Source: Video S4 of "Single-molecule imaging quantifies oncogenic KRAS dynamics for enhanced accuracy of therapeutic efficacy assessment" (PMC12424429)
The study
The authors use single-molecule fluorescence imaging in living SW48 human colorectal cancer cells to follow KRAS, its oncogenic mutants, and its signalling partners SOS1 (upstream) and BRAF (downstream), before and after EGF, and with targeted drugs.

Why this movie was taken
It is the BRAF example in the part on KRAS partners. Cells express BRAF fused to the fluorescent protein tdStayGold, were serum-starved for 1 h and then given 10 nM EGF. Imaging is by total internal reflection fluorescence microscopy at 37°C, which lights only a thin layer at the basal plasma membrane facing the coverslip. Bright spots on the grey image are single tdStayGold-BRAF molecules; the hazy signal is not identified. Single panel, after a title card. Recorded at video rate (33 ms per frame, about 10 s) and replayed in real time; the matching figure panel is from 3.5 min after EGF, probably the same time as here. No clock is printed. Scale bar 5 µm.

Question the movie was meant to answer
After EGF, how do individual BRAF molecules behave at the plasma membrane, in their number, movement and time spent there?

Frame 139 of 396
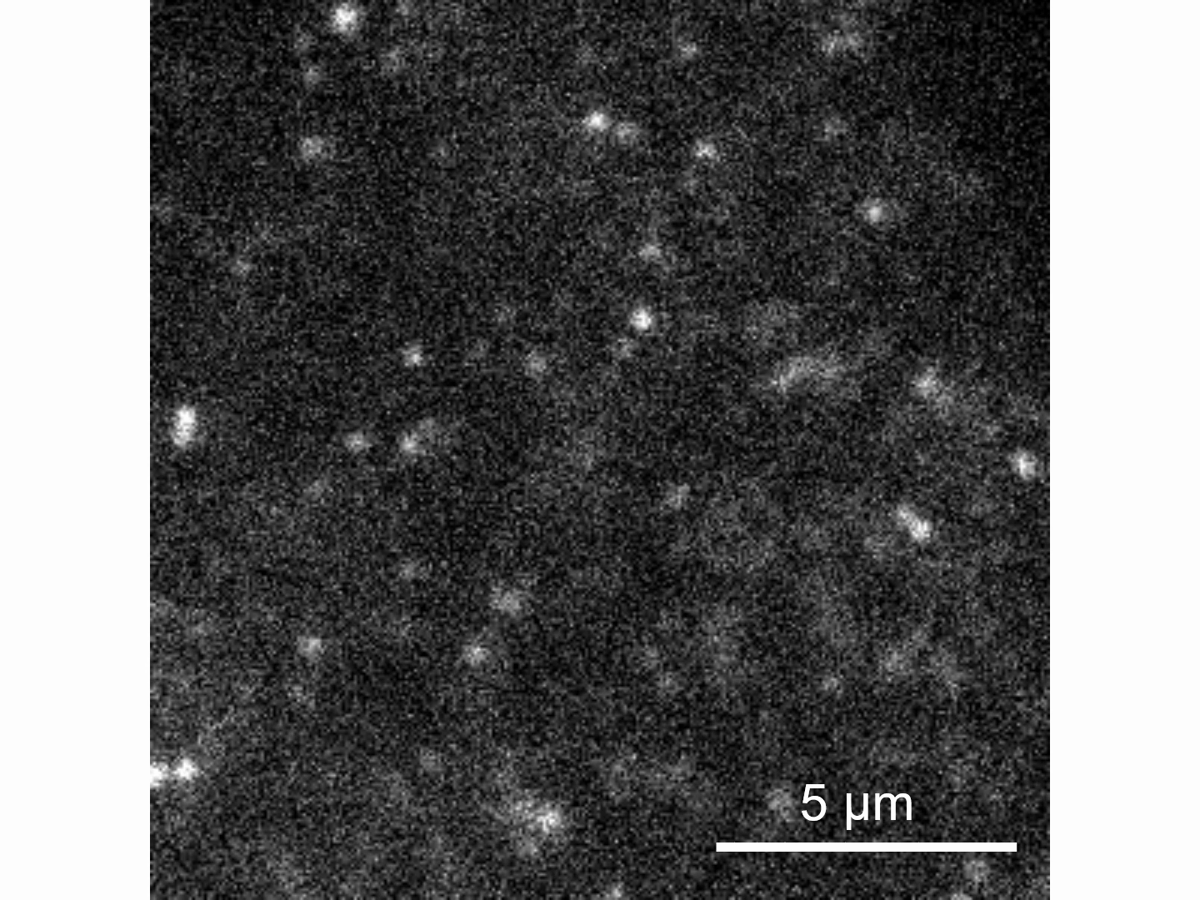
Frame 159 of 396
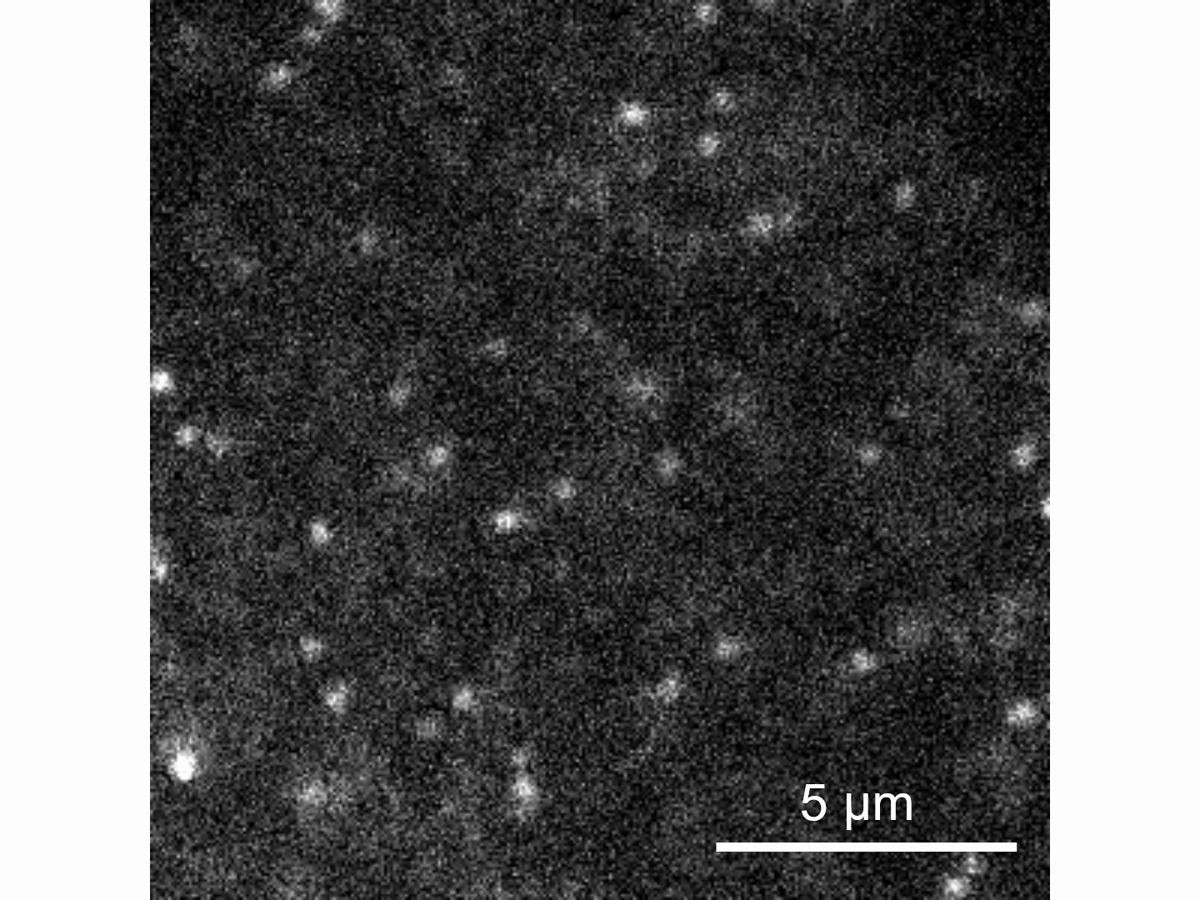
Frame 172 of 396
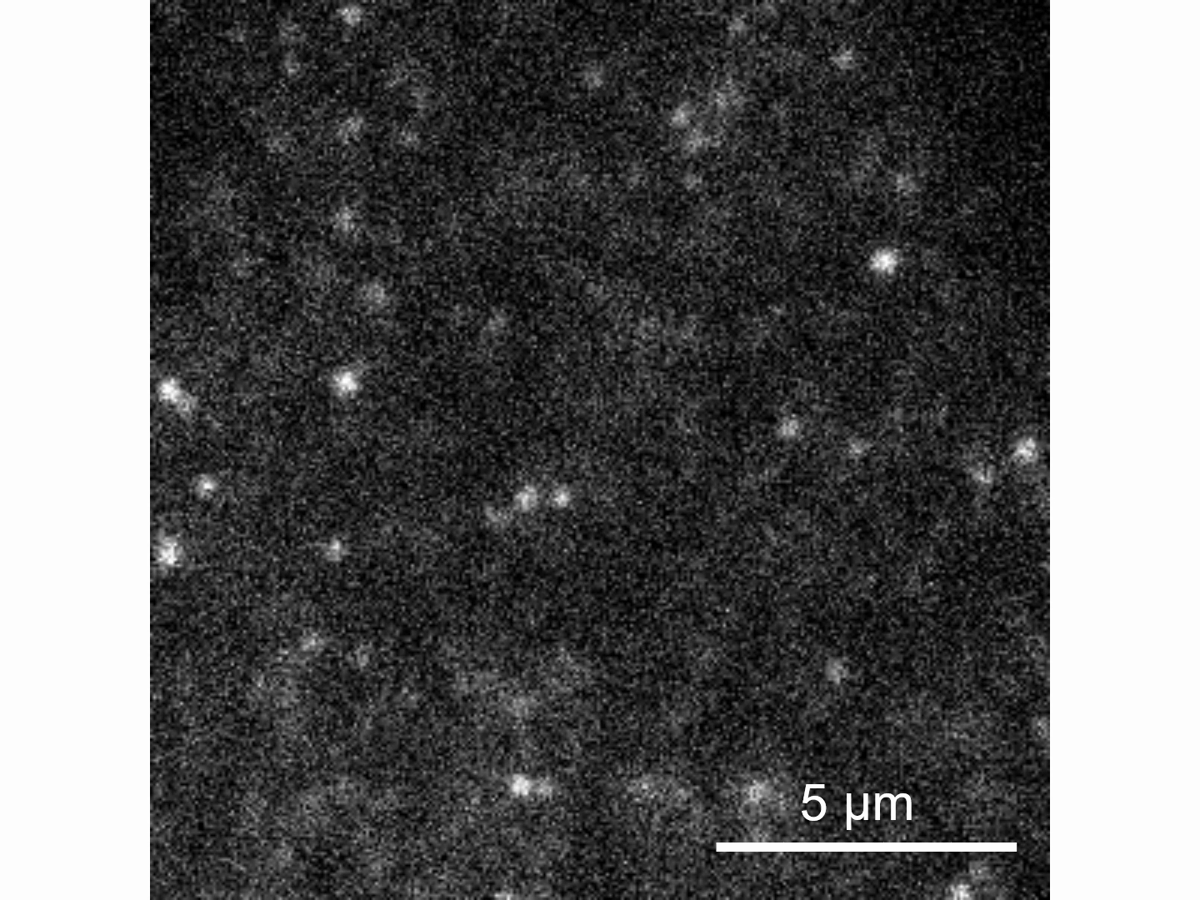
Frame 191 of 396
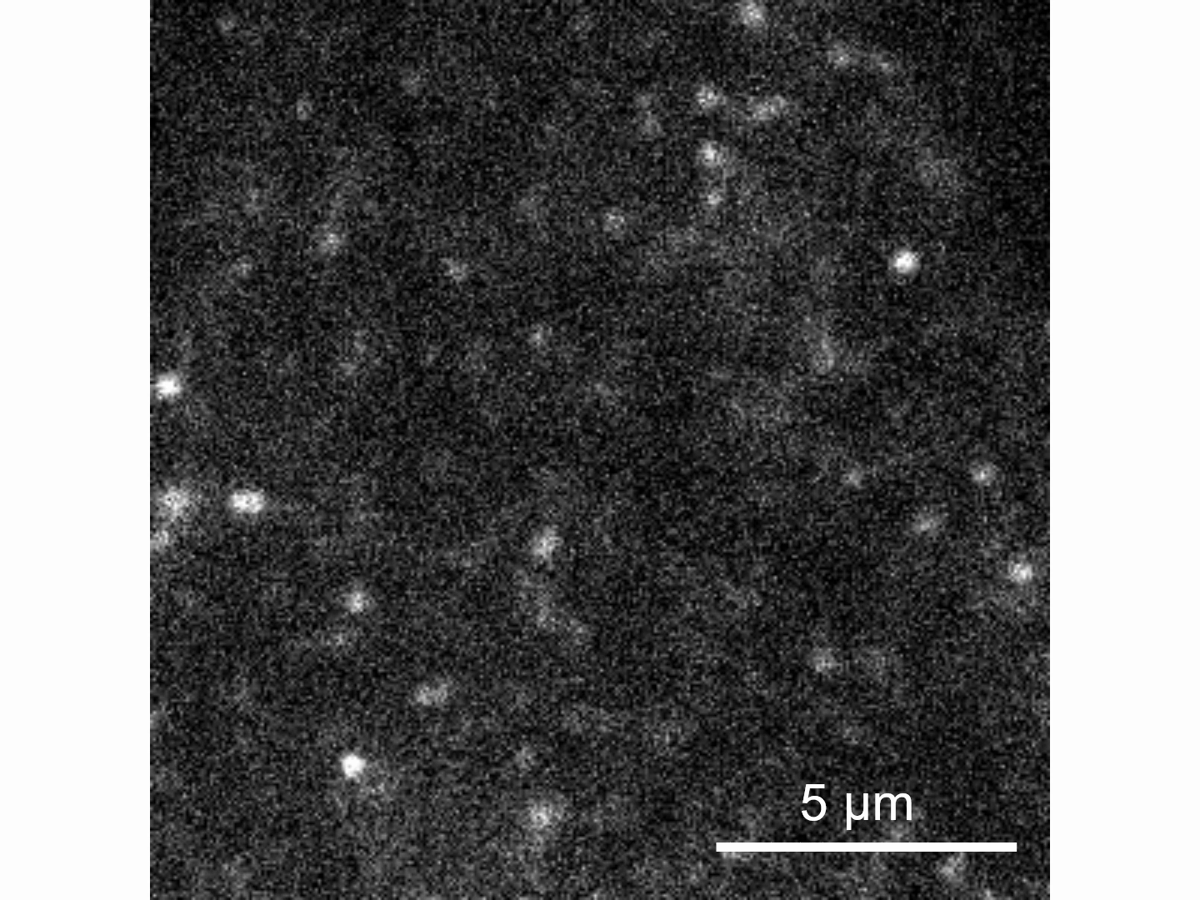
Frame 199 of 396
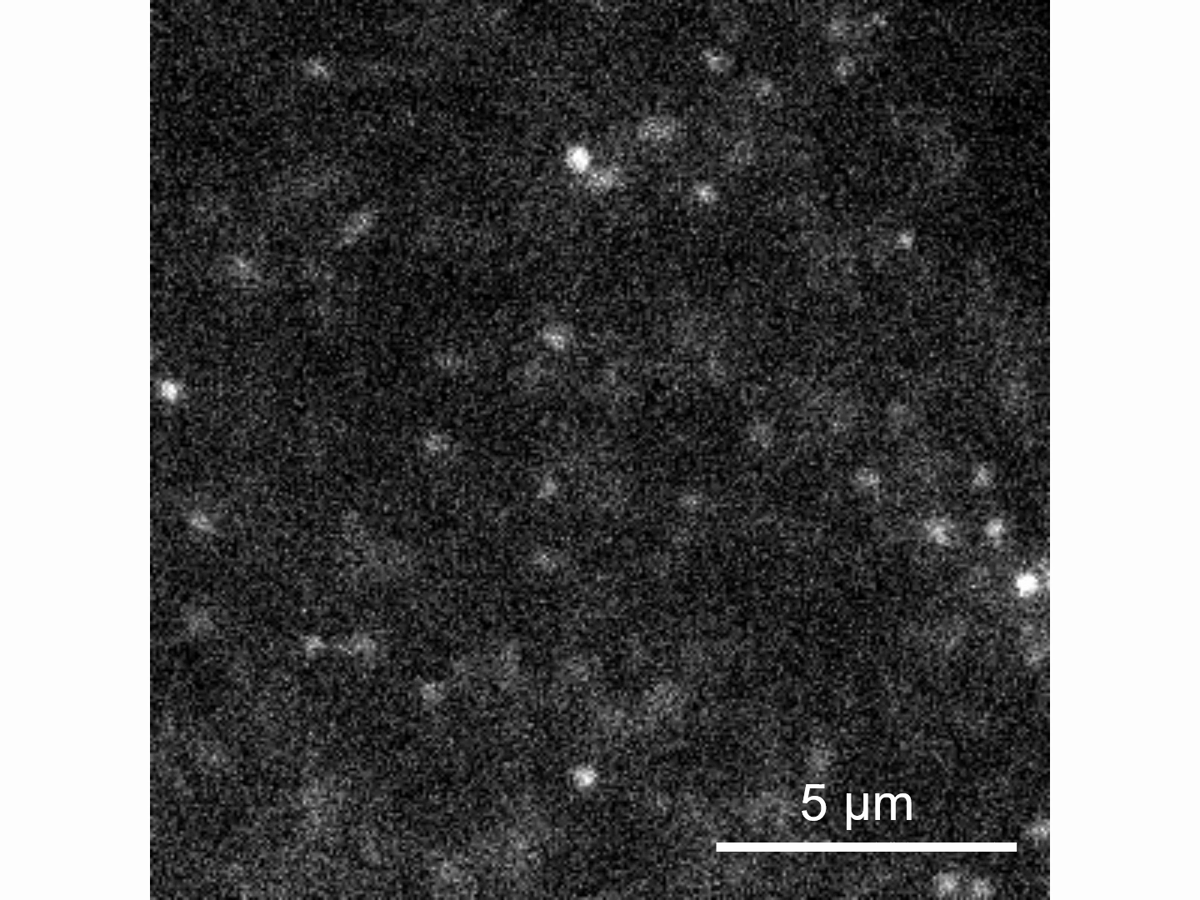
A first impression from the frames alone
BRAF keeps returning to one upper-right membrane patch for most of the movie. Seen in frames: read by eye, BRAF lies within about 0.5 to 0.7 µm of one place in most displayed views from 136 to 385. One nearly fixed molecule is there at 191-222. The patch is empty at 237-248. At 251 BRAF is back within a few tenths of a µm of the old site, and the patch is occupied again at 259-271 and in most views at 293-385, sometimes by two molecules. At 395 only diffuse signal remains. The notes describe these as separate events and look for a patch only at lower centre. Known: most stays here end within 0.5 s, and a random patch this size should be occupied in a minority of views at the movie's mean density. Inference: a standing capture site, such as local KRAS-GTP, a receptor or scaffold assembly, or a favourable lipid area, may outlive its individual BRAFs. A few long-lived molecules plus chance, or better illumination there, remain possible.

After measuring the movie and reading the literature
One BRAF-crowded patch need not be special
In one cell, a small membrane patch holds a BRAF molecule in most frames, but two long tracks supply about two thirds of the sightings and randomised maps sometimes contain patches as busy, so a lasting docking site is not shown, although one with few visits cannot be ruled out.

BRAF is a cytosolic kinase that docks briefly on active KRAS at the membrane. The first reader saw it return to one upper-right patch through most of the movie and proposed a standing capture site. Two checks that such a site should pass came out against it; the third, a second colour, cannot be run here.

The crowding is real. A 0.5-0.7 µm circle at 12.25, 4.0 µm is occupied in 22-28 of 37 listed views, against 5-9 for random patches. The dark gap at 236-247 and the reappearance at 249, about 0.25 µm away, are also real. Drift and brighter illumination are excluded.

The returning is not established. Two of seven tracks, 146-235 and 290-384, give 103 of 159 detections; without them occupancy falls from 0.65 to 0.29, still in the upper part of the map. Stationary visits are spread over about 1 µm. Six tracks start within 0.6 µm, against 3.5 expected, P = 0.14. Because the patch was chosen for being busy, it must be compared with the busiest place in randomised movies: 7 of 60 reach its 0.65, and at 0.5 µm it lies at the null median.

These tests are weak. Six arrivals injected at one site were almost never detected, and about fifteen were needed. At a place named in advance the occupancy would be rare (99.9th percentile). The site is therefore unproven, not excluded. Track swaps and the identity of molecules across gaps are unresolved.

Across the cell, stationary visits recur within 150 nm after 1-3 s above local chance (18 against 10.1), but only one of those pairs lies in this patch and no excess remains beyond 3 s, although six injected sites were recovered there. SOS1 and KRAS movies show short-range excess too, confounded by cell shape and density.

The source paper draws this recording's trajectories in Figure 5A; its still matches frame 361 by eye. It analyses trapping molecule by molecule, with 11.8% of BRAF immobile, and in the passages read does not test reuse of places. Reuse itself is known: KRAS G12D domains are revisited over minutes (PMC7060040), and NRas/BRAF co-clusters last 1-2 minutes (PMC9593252).

Conclusion: an accurately seen busy patch, best explained (about 0.7) by two long tracks, passing molecules and selection of the busiest place. Cause is untested. More BRAF cells and a second colour for KRAS or EGFR would decide it.

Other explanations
1. Standing capture site (KRAS-GTP, receptor, scaffold or lipid) outliving single BRAFs: about 0.15. For: reappearance about 0.25 µm away after a dark gap (236-247); across the cell, stationary visits return within 150 nm after 1-3 s more than expected (18 against 10.1, p 0.02; 11.3 and p 0.04 with a tighter null; 12 of 18 with a verified dark gap). Against: only 1 of those 18 pairs is in this patch (4 of 41 at 250 nm); beyond 3 s no excess (17 against 13.8, p 0.24; at 250 nm 32 against 38.6), whereas the claim needs about 8 s. That test does detect six injected sites of four visits (34 against 13.9 at the longest lag), but not necessarily one site alone. Nature of any partner: untested.
2. Same molecule blinking or leaving the thin lit layer during 236-247: about 0.2 for that gap, not testable in one colour. Track swaps also occur, as when a bright molecule joins a dim one at 302-304, so the two long tracks may each contain more than one molecule; that would weaken the best explanation.
3. Better illumination: under 0.05 here (1.03x). Uneven density of molecules: real elsewhere in the cell (busiest place 16 starts; randomised maximum 10-12) and may raise the pooled statistics.

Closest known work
Nearest: PMC7060040 (opened), KRAS G12D tracking in U2OS cells: different molecules, or the same one returning, visit the same immobile and intermediate domains, lasting minutes. Same: revisited trapping places, tested by pair correlation over time. Differs: KRAS mutant, not BRAF.
PMC9593252 (opened): NRas and BRAF co-clusters after EGF in melanoma cells, stable about 1-2 min, with GPI-enriched domains as possible nucleation sites. Same: BRAF gathered at lasting places. Differs: PALM clusters with NRas, not returns of single molecules.
PMC10902389 (opened): KRAS with RAF1 RBDCRD slows and clusters on bilayers; no site recurrence.
PMC12540644 (opened): Raf recruitment; not this question.
Left as new: nothing shown for this patch; at most a weak 1-3 s return tendency of BRAF in one cell.

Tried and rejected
Illumination hot spot (1.03x) and stage drift rejected; duplicated frames removed. KRAS-movie drift estimate (48, 112 px) failed for want of fixed structure and was ignored. Comparison with random fixed patches looks striking but ignores that the patch was chosen afterwards; replaced by the maximum-over-map null. My first draft called the start test decisive; the injection control showed it cannot see 3-6 visits, so this was withdrawn. SOS1 recurs at all lags (122 against 71.7 at 3-10 s), but cell outline confounds the null. A check returned no output and was rerun smaller.

